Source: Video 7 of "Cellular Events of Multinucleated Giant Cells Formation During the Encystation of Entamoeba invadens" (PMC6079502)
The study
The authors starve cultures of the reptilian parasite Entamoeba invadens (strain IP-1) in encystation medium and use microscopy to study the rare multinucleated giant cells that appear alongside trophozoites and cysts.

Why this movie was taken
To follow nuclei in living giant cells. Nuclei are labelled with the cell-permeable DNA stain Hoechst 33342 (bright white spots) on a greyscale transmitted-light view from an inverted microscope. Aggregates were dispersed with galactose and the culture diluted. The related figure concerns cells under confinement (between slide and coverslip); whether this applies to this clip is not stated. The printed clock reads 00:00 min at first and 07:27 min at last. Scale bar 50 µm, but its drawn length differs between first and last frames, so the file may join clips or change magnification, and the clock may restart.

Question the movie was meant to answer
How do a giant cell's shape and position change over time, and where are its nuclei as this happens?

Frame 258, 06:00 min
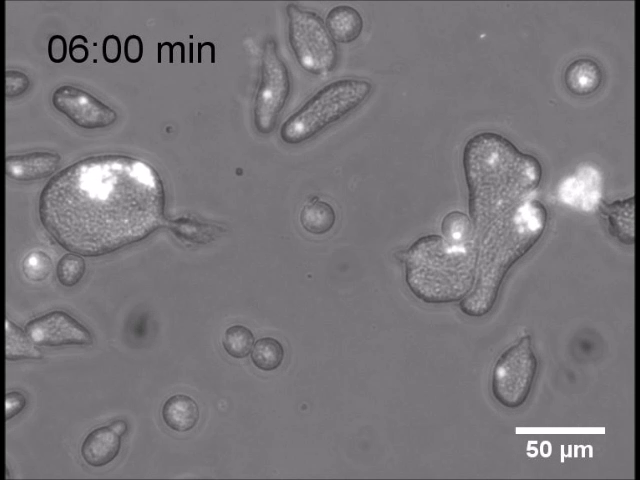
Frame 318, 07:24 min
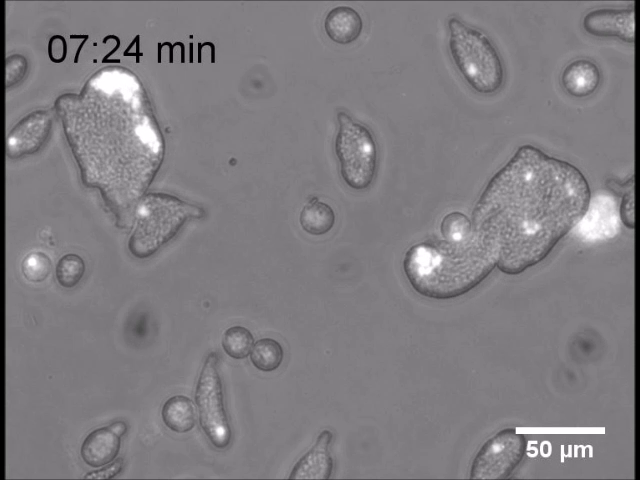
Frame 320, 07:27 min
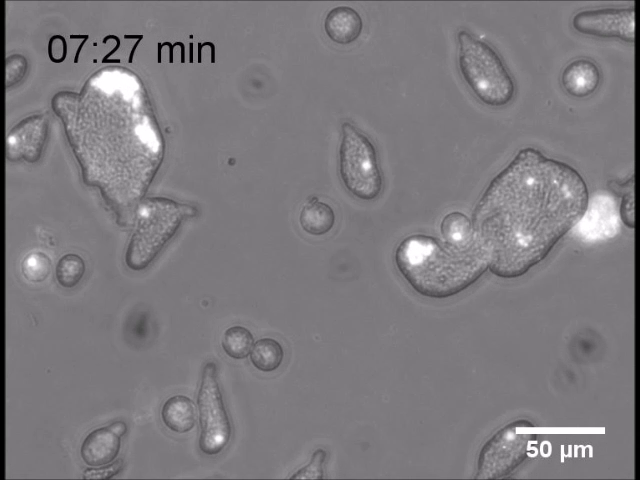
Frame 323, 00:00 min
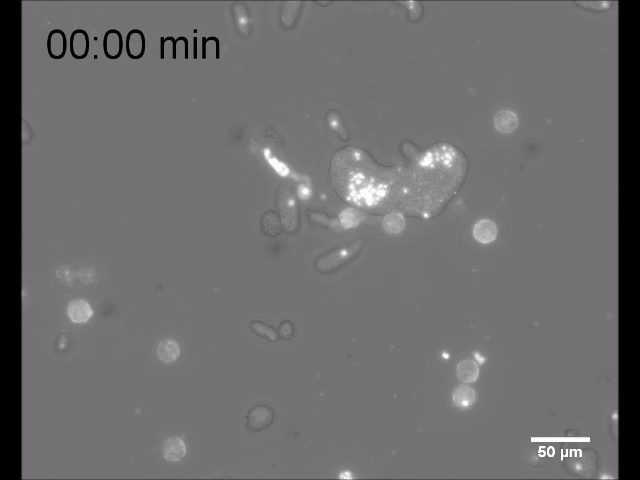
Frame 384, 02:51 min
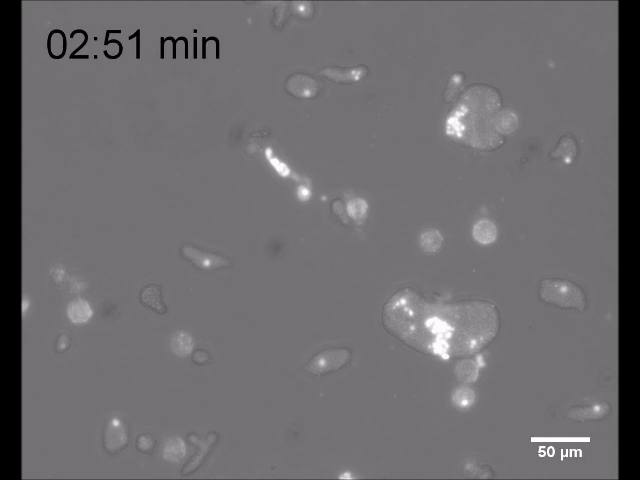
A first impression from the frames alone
Giant-cell bridges make their final break with no trophozoite seen at them. Seen: all three threads part between consecutive clock readings with no motile trophozoite visible at the break, and in the second giant a gap of about 70 µm opens within one 3 s step. Known: E. invadens bridges are often cut by midwife trophozoites (PMC6562445). Inferred: opposing crawling fronts can finish fission by stretching, so giants may need midwives less because their lobes can pull harder or longer. Earlier trophozoite contacts may still have thinned the first bridge.

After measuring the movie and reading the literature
Giant amoebae snap their own connecting threads
In all four thread breaks checked in this movie, giant amoebae pulling apart parted with no helper amoeba at the thread, which the source paper already describes and which was counted in a related amoeba in 2009.

What cannot be tested comes first: no movie measures force, removes helpers or compares giants with ordinary dividing trophozoites. The claim that giants need 'midwives' less because they pull harder is therefore untested.

Starving Entamoeba invadens cultures form rare multinucleate giants. When a giant's lobes crawl apart they stay joined by thin threads. The first reader saw three threads part with no trophozoite beside them. That holds, and a fourth break joins them: 4 of 4 breaks examined, in two giants. In the three measured, the empty stretch along the thread jumps from at most about 10 µm to 22, 64 and 36 µm within one clock step. The only splice is at frame 323. The nearest free trophozoite was about 85, 65-75 and 30 µm away, by eye because segmentation failed; the fastest noisy step was about 19 µm in 3 s. The big gap in the second giant is mostly a long thread vanishing as stubs recoil.

One measurement goes against a fully unassisted account. At about 03:20-03:50 a single-nucleus trophozoite crossed the first giant's junction and left; its arms were thin threads afterwards. The later main break lies in another arm, but both breaks in that giant have a helper in their history. The second giant's two breaks are cleaner: no trophozoite is on its neck in any frame from 353 to 377, or in every second frame from 405 to 455.

In other movies the picture is mixed. Video_5 has 2 of 2 closely examined breaks without a trophozoite at the thread; Video_4 is ambiguous, with a trophozoite touching the stub after the break. Video_8, the positive control, shows a trophozoite on the bridge as it parts. Both routes occur in giants.

This is known. The source paper says confined giants move in opposite directions, 'tearing itself into daughter cells', treats helpers as an additional route, and prints this clip before and after the first break in Figure 4C. In E. histolytica 18 of 40 divisions were severed independently, 14 with helpers and 8 failed, and the authors call E. invadens similar. Multinucleate Acanthamoeba also stretch a bridge until it breaks. The reader's citation for Entamoeba midwives is a Dictyostelium study.

Stretching is the best explanation of the last step, but tension is inferred, and contact with fixed cysts or debris may contribute. What remains new is a four-break tally and one crossing that did not sever: already in the source paper in substance, and of low interest.

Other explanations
1. Earlier midwife thinning, delayed rupture. For: the crossing in giant 1. Against: none in giant 2's necks in the frames checked; the break in A is not at the crossed arm. About 0.25 for A, higher (0.4) for D whose arm adjoins the crossing, 0.05 for B and C.
2. Trophozoite out of focus or between frames. For: one focal plane, 3 s steps. Against: 30-85 µm away versus at most about 19 µm per step. About 0.03.
3. Snagging on fixed cysts or debris: A runs beside a cyst, B beside two, C carries a small lump. Not excluded; about 0.15 as a contributor.
4. Splice artefact: only scene cut is at frame 323. About 0.01.
5. Giants need midwives less because their lobes pull harder: untested; no comparison with ordinary cells, no force, selected movies. Videos 8 and 9 show giants with helpers, and ordinary E. histolytica sever alone in 18 of 40 divisions. About 0.08.

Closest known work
Nearest: PMC6079502 (source, opened): same clip; reports self-tearing and, separately, helper severing; no tally.
PMC2659751 (opened): E. histolytica, 40 divisions: 18 independent severing, 14 helped, 8 failed; says E. invadens is similar. Differs in species and in using ordinary cells, not fusion-made giants.
PMC7374626 (opened): multinucleate Acanthamoeba stretch a bridge until it breaks; different genus.
PMC6562445 (opened): the reader cites it for E. invadens; it is a Dictyostelium study that only cites Biron 2001 for Entamoeba. Traction drops when a midwife crosses; division slower without one (183 vs 143 s).
PMC10543420 (opened): review repeating the source.
Biron 2001 not opened. Left as new: only the small tally (4 of 4 here) and the trophozoite crossing that did not sever the junction.

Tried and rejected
Automatic trophozoite distances: two segmentations failed on low contrast, so distances are by eye. Splice artefact: rejected. Hidden trophozoite between frames: rejected by speed. Claim that giant 1 was untouched: rejected. Lead-up inspection for further crossings in A, B and C: none found. Searches for a tally of assisted versus unassisted giant-cell breaks: none found.

